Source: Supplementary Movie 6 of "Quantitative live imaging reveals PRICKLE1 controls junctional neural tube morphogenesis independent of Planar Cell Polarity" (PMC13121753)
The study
The authors live-image transgenic quail embryos to follow cells of the junctional zone, the region between primary and secondary neurulation, and test what the protein PRICKLE1 (PK1) does there.

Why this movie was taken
To compare cell movements with and without PK1 knockdown. Embryos were electroporated at about the 1-somite stage with a scrambled control miRNA (top, "Control") or a PK1 miRNA (bottom, "PK1 KD"), each upstream of the nuclear marker H2B-miRFP670, and imaged by confocal microscopy from about the 7-somite stage. Only computed tracks of labelled nuclei are drawn, not the raw fluorescence, so the first frame is empty. The view is a transverse plane: dorsal up, ventral down, medial in the centre, lateral at both sides. Track colour gives displacement, blue 0 to red 20 µm (probably along the dorsoventral axis; the label says only "Displ"). Labelling is mosaic, so the number of tracks need not match between panels. Clock 0 to 180 min; scale bar 50 µm.

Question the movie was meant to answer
How do cells at different mediolateral positions move along the dorsoventral axis, and does this differ between control and PK1-knockdown embryos?

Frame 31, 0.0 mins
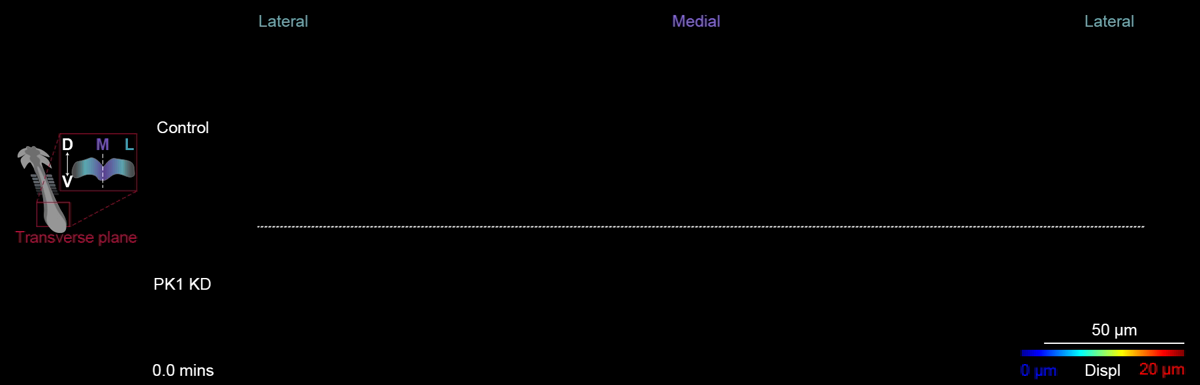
The junctional zone is the stretch of the caudal embryo where the neural tube changes its way of forming: rostrally an epithelial plate folds and closes (primary neurulation), while caudally mesenchymal cells gather and become an epithelial tube (secondary neurulation). In chick, earlier work showed that the two modes overlap here, with superficial midline cells losing epithelial character and ingressing ventrally while more lateral cells remain epithelial and fold. The inset fits that geometry, drawing a sheet with a medial dip flanked by raised shoulders.

PRICKLE1 is a cytoplasmic core component of the planar cell polarity pathway, which in other tissues orients junctional and actomyosin remodelling and cell movement. Its loss could therefore weaken medial ingression, lateral folding, or both. Knockdown cells carry the PK1 miRNA and H2B-miRFP670, so each tracked nucleus stands in for a cell that received the construct. Nuclei in a pseudostratified epithelium also shuttle apicobasally with the cell cycle, so short or reversing tracks need not mean that the whole cell moved.

At 0 min neither embryo has any recorded movement, because tracks need time to accumulate. The empty panels say nothing yet about cell number, tissue shape or a knockdown effect; the embryos are at about the 7-somite stage.

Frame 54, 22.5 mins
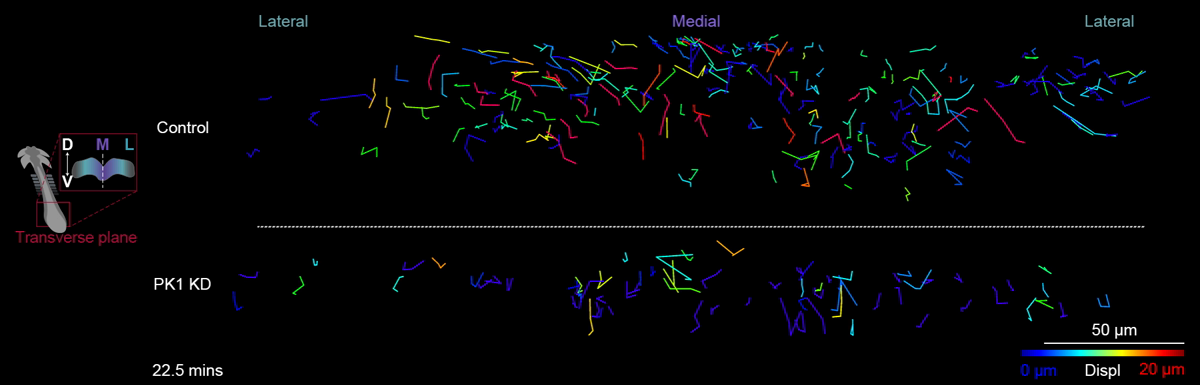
Control cells near the midline and on its flanks are already moving down into the tissue. Several medial nuclei travel ventrally over successive 7.5 min intervals, and many on the left flank move both ventrally and toward the midline. This fits early ingression, although apicobasal nuclear shuttling could still produce some of these steps. Convergence is not symmetric: left-flank nuclei average about 4 µm toward the midline per 15 min, right-flank nuclei less than 1 µm, and midline nuclei themselves shift about 2.5 µm the same way as the left flank, so shared sideways drift probably contributes.

Even tracks only a few micrometres long carry high displacement values, and these values stay fixed as the tracks lengthen. The colour therefore probably reports each cell's displacement over the whole recording, not progress so far. On that reading, large movers cluster medially and paramedially in the control, while most far-lateral cells move little.

PK1-knockdown nuclei do move, often with bends and reversals, and a few descend: one on the left flank sinks about 11 µm by 15 min and one beside the midline drops about 9 µm in a single step. Most are coded low, although the few nearest the midline carry intermediate values. That suggests weakened directional movement rather than immobility, with sparse labelling as a caveat. The tracked knockdown nuclei also span only about 34 µm of depth, against 57 µm in the control, from the very first interval. Recorded movement did not produce that difference; it could reflect sampling, tissue thickness or knockdown effects before imaging.

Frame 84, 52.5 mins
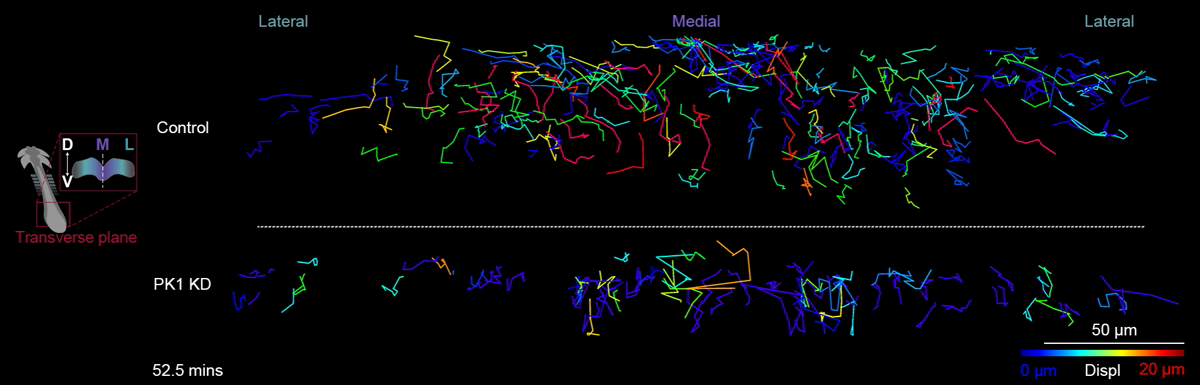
Control cells on the medial flanks keep sinking, but in bursts rather than steadily. Left of the midline, several large movers extend ventrally along curved paths. On the right flank, one descends until about 30 min, then turns and lingers at depth, while a cell at the midline itself sinks about 12 µm over several intervals. Descent followed by local wandering fits ingressing cells reaching a deeper layer, though nuclear shuttling could also give such pauses. Many superficial midline nuclei stay dorsal, so ingression is not uniform even medially.

PK1-knockdown nuclei remain active but mostly zigzag: their average depth changes little or drifts slightly dorsally, while control midline and flank nuclei sink about 1 µm per 15 min on average. Probably their motility persists while polarity-dependent force is poorly coordinated. The shallow band itself was present from the first interval, so it does not show descent failing now. The midline exception drops about 11 µm by 37.5 min, jumps about 23 µm sideways by 45 min and most of the way back by 52.5 min, possibly a tracking error.

A far-lateral knockdown nucleus travels similarly far sideways yet is coded near zero, supporting a dorsoventral displacement scale unless it later returns.

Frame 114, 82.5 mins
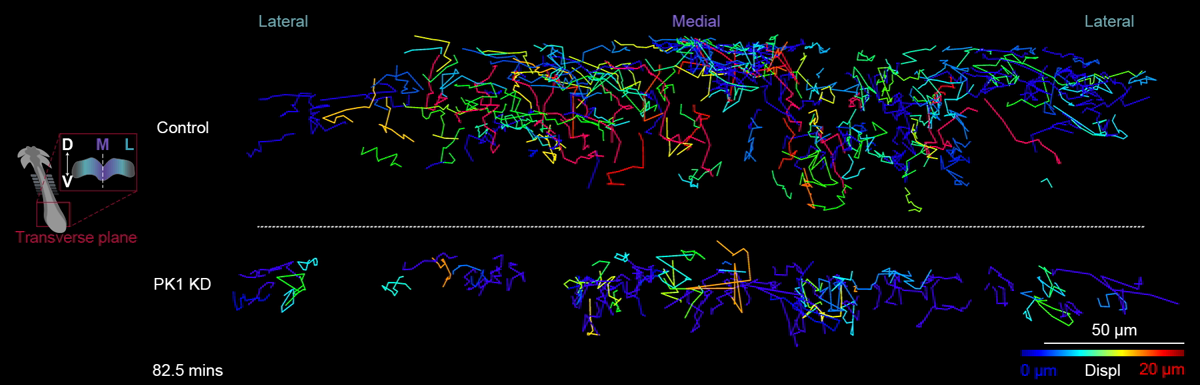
Control cells on the medial flanks keep descending, but several early large movers have now largely stopped. On the right flank, one drops about 5 µm between 52.5 and 60 min, then turns sideways; another ends its outward descent by about 60 min and only jitters afterwards. This strengthens the idea of fast ingression followed by settling at depth, perhaps as cells meet a deeper layer, though a pause in nuclear migration would look similar.

Lateral control cells behave differently. Several on both sides travel roughly 10 µm or more toward the midline by 75 min with little descent, while a few superficial ones move outward. Such movement could reflect tissue convergence or local rearrangement rather than ingression.

PK1-knockdown nuclei still wander, mostly within the shallow band. One on the right flank extends about 3 µm beyond the earlier ventral limit, so descent is not abolished. The midline exception, already back from its sideways jump, now swings up and down by about 10 µm per interval, making it weak evidence for real ingression.

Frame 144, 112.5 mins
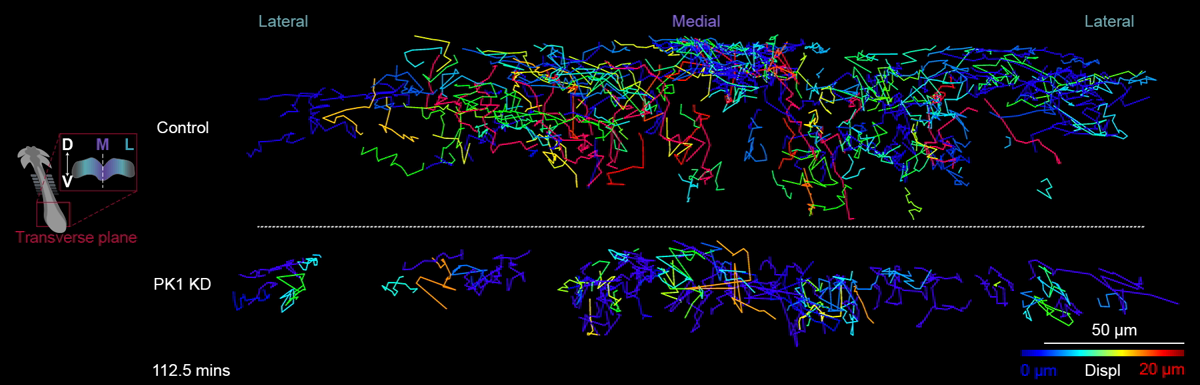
Control cells on the medial flanks are still descending, so ingression is not just an early burst. One left of the midline drops roughly 8 µm between 90 and 105 min, and right of the midline a large mover sinks about 10 µm to reach the deepest tracked level by 97.5 to 105 min. Two smaller movers already at depth sink about 4 µm more; one then stalls and the other turns sideways, again suggesting settling. Another nucleus near the midline instead climbs back about 6 µm, as apicobasal nuclear shuttling could produce.

One earlier inference needs softening: some large movers' tracks are completely unchanged, so those nuclei may have been lost to tracking rather than stopped.

PK1-knockdown cells mostly keep wandering in the shallow band, but a few now gain depth. The most convincing sits on the right flank and sinks about 11 µm in consecutive ventral steps, with little sideways movement. The midline exception drifts outward and down in smaller, more believable steps. A third large mover, about 90 µm left of the midline, leaps sideways and then drops about 9 µm in one step, so a linking error is possible there. Sustained descent therefore still occurs in a few labelled cells, perhaps reflecting incomplete knockdown.

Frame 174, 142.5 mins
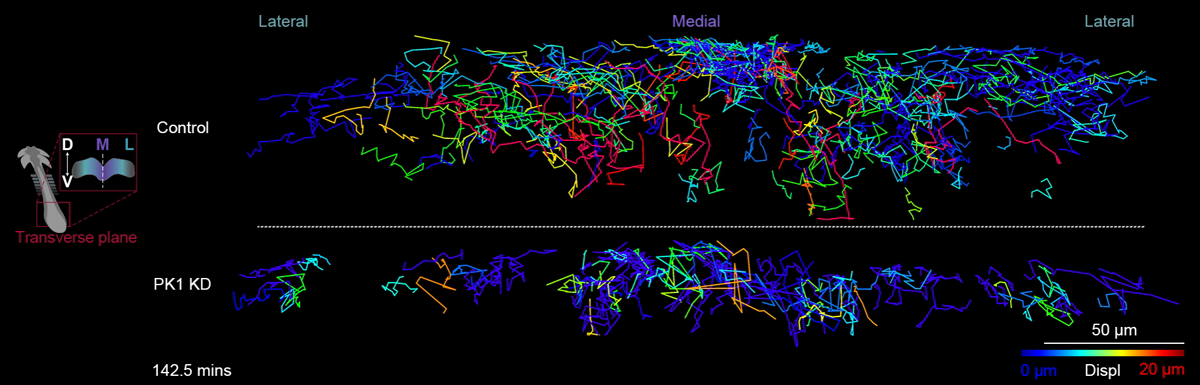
In controls, many cells that reached depth have swapped descent for sideways travel. The deepest large mover, right of the midline, gains no more depth and runs roughly 13 µm toward the midline by 142.5 min. Left of the midline, another deep large mover shifts about 9 µm medially at nearly constant depth, while a neighbour drops about 4 µm and outward, then extends no further. Smaller deep movers wander, and one turns back up. "Settling" was therefore too static a word: these cells stop descending but stay motile, probably migrating or rearranging in a deeper layer, though large single steps could include tracking errors.

Descent is not over at shallower levels. On the left flank, a large mover about 80 µm from the midline sinks roughly 12 µm while moving medially, and another nearer the midline sinks about 9 µm. Late ingression from more lateral positions would look like this.

PK1-knockdown cells still mostly crisscross the shallow band. A few near the midline move ventrally by about 6 to 10 µm, some in single steps. Brief descents of this size could be nuclear shuttling, so they do not yet show ingression. Newly tracked nuclei near the midline now tend to lie more dorsally than before. The midline exception has not moved since 112.5 min and may no longer be tracked.

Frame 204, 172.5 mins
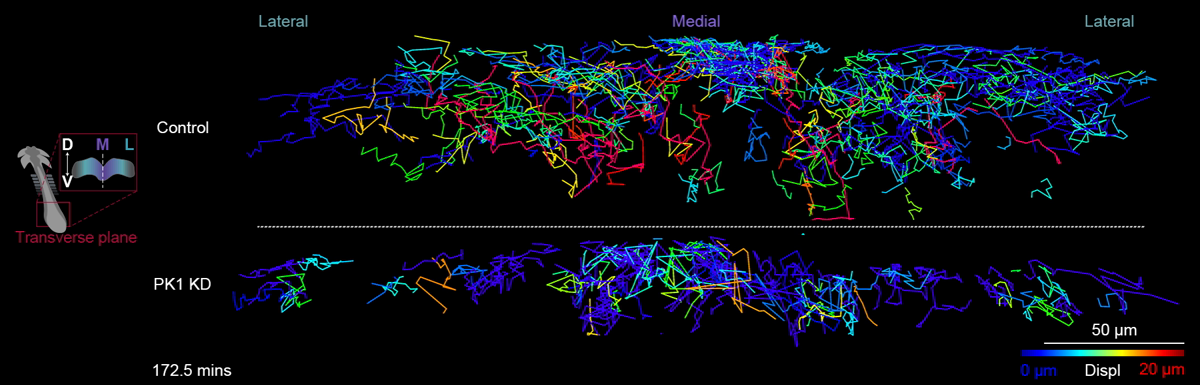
Deep ingression adds almost nothing new in the control over this half hour. No nucleus passes the deepest level reached earlier, and the deepest large movers' tracks are essentially unchanged, so those cells have either finished descending or been lost to tracking. Nuclei still moving at depth make little ventral progress: one left of the midline steps about 5 µm outward and slightly dorsally by 150 min, and a smaller mover only zigzags in place. At middle depth, a few large movers stay active, one on the left flank taking a stroke of nearly 10 µm that is mostly sideways. Superficial midline nuclei keep jostling dorsally.

PK1-knockdown cells remain motile, but their overall ventral limit does not advance either. Instead, movement concentrates in the dorsal part of the band, with new tracks appearing superficially. Just left of the midline, long crossing strokes build up, some about 10 to 12 µm long but crossing no more than about 7 µm of depth. Their low to moderate displacement coding implies limited net gain, as expected from reversals, nuclear shuttling or mislinked neighbours. Lateral nuclei move several micrometres toward the midline at nearly constant depth, so medial movement is not abolished. The contrast remains mainly one of sustained ventral progress, though sparser labelling and one embryo per condition limit it.

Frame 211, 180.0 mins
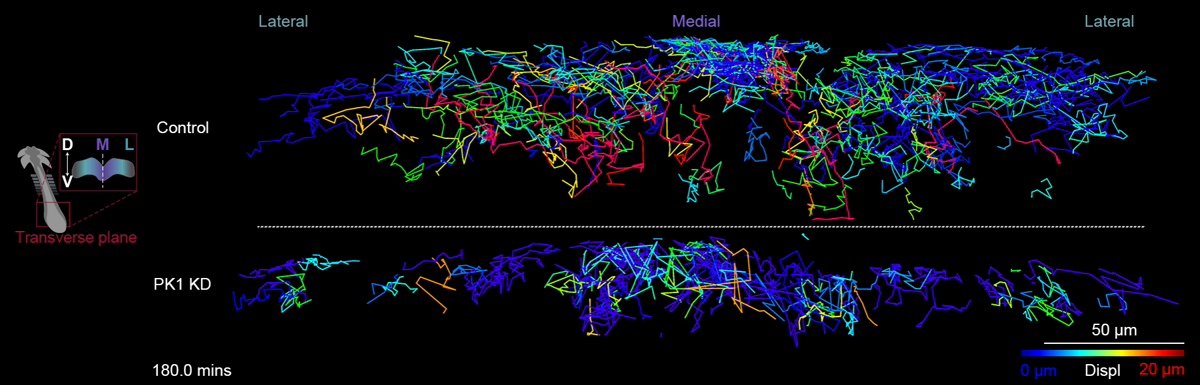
Neither embryo shows a new round of ingression in this last 7.5 min. In the control, a large mover left of the midline steps about 5 µm sideways at nearly constant depth, again suggesting that cells stay motile after descending, and no nucleus passes the earlier ventral limit.

PK1-knockdown nuclei near the midline are still active: one low-displacement track gains a steep stroke of roughly 11 µm through the shallow band, and a neighbour steps about 4 µm ventrally. More laterally, nuclei shift several micrometres outward. None of this deepens the tracked population, so motility clearly survives.

Over the full 180 min, large displacements concentrate in control medial and paramedial cells, with smaller ones laterally, and are rare after knockdown. This supports PK1 promoting sustained ventral ingression, probably by orienting contractility or junction remodelling. Nuclear tracks cannot identify that mechanism, and different tissue thickness or sparser labelling could exaggerate the contrast.

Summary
In the junctional zone, medial epithelial cells are thought to leave the surface and ingress while lateral cells stay epithelial and fold. The nuclear tracks fit part of this. By 22.5 min, control cells near the midline and on its flanks were moving ventrally. By 52.5 min many large movers had descended in bursts, while many superficial midline nuclei stayed dorsal and most far-lateral cells gained little. One large mover right of the midline reached the deepest tracked level by about 97.5 to 105 min. By 142.5 min it and other deep cells were travelling sideways, although large movers on the left flank still sank about 9 to 12 µm in that half hour. Large descents then almost ceased, and the ventral limit did not change to 180 min.

PK1-knockdown nuclei stayed motile throughout, but mostly zigzagged, with few large displacements and late movement concentrated dorsally. A few did descend, one on the right flank by about 11 µm in steady steps. PK1 therefore probably promotes persistent ventral movement rather than motility itself. The knockdown band was shallower, about 40 µm against 66 µm by the end, but it was already 34 against 57 µm at the first interval, so its depth is not evidence of descent failing during the movie. Folding could not be judged, because no tissue outline is drawn.

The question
Partly answered. The displacement value rises with net ventral gain and not with sideways distance, so it is very probably dorsoventral. In the control, the largest displacements belong to medial and especially paramedial cells: about 20 to 30% of drawn track length there, against 2 to 3% at the lateral edges. Another tracking movie from the study, titled as showing medial ingression, has the same medial peak. After PK1 knockdown this pattern is much weaker: large values make up about 4% of track length overall against 15% in the control, and two of the few large movers include suspect sideways jumps. The coded difference is present from the first interval, because values cover the whole recording; average depth change separates the embryos by 52.5 min. The 0 min frame is empty. One embryo per condition, sparser knockdown labelling, possible differences in tissue thickness or sampled depth, tracking errors and nuclear shuttling prevent a firm conclusion about whole-cell ingression.

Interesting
First, control cells on the medial flanks descend more than many superficial midline nuclei (52.5 to 180 min). Midline cells might ingress later or be replenished from the sides. Moderately sure about the pattern, unsure of the cause; photoconverting midline and flank cells separately and following them with a membrane marker would test it.

Second, some control cells that reach depth then travel sideways, including a run of roughly 13 µm toward the midline by 142.5 min. They could be migrating or rearranging among mesenchymal cells. Low to moderate confidence, since linking errors are possible; membrane imaging with basement-membrane and epithelial markers would help.

Third, knockdown nuclei make steps about as long as control nuclei, with long strokes of roughly 10 to 17 µm, but with little net gain. In partly reconstructed tracks, ventral moves of more than 6 µm within a half hour were about equally frequent in both embryos (near 8%), while dorsal moves of that size were about twice as frequent after knockdown (5% against 2%). Descents may start but fail to persist, or nuclei may simply be shuttling. Low confidence; comparing path straightness at matched labelling density, with apical-surface, myosin and cell-cycle reporters plus miRNA-resistant PK1 rescue, could separate these.

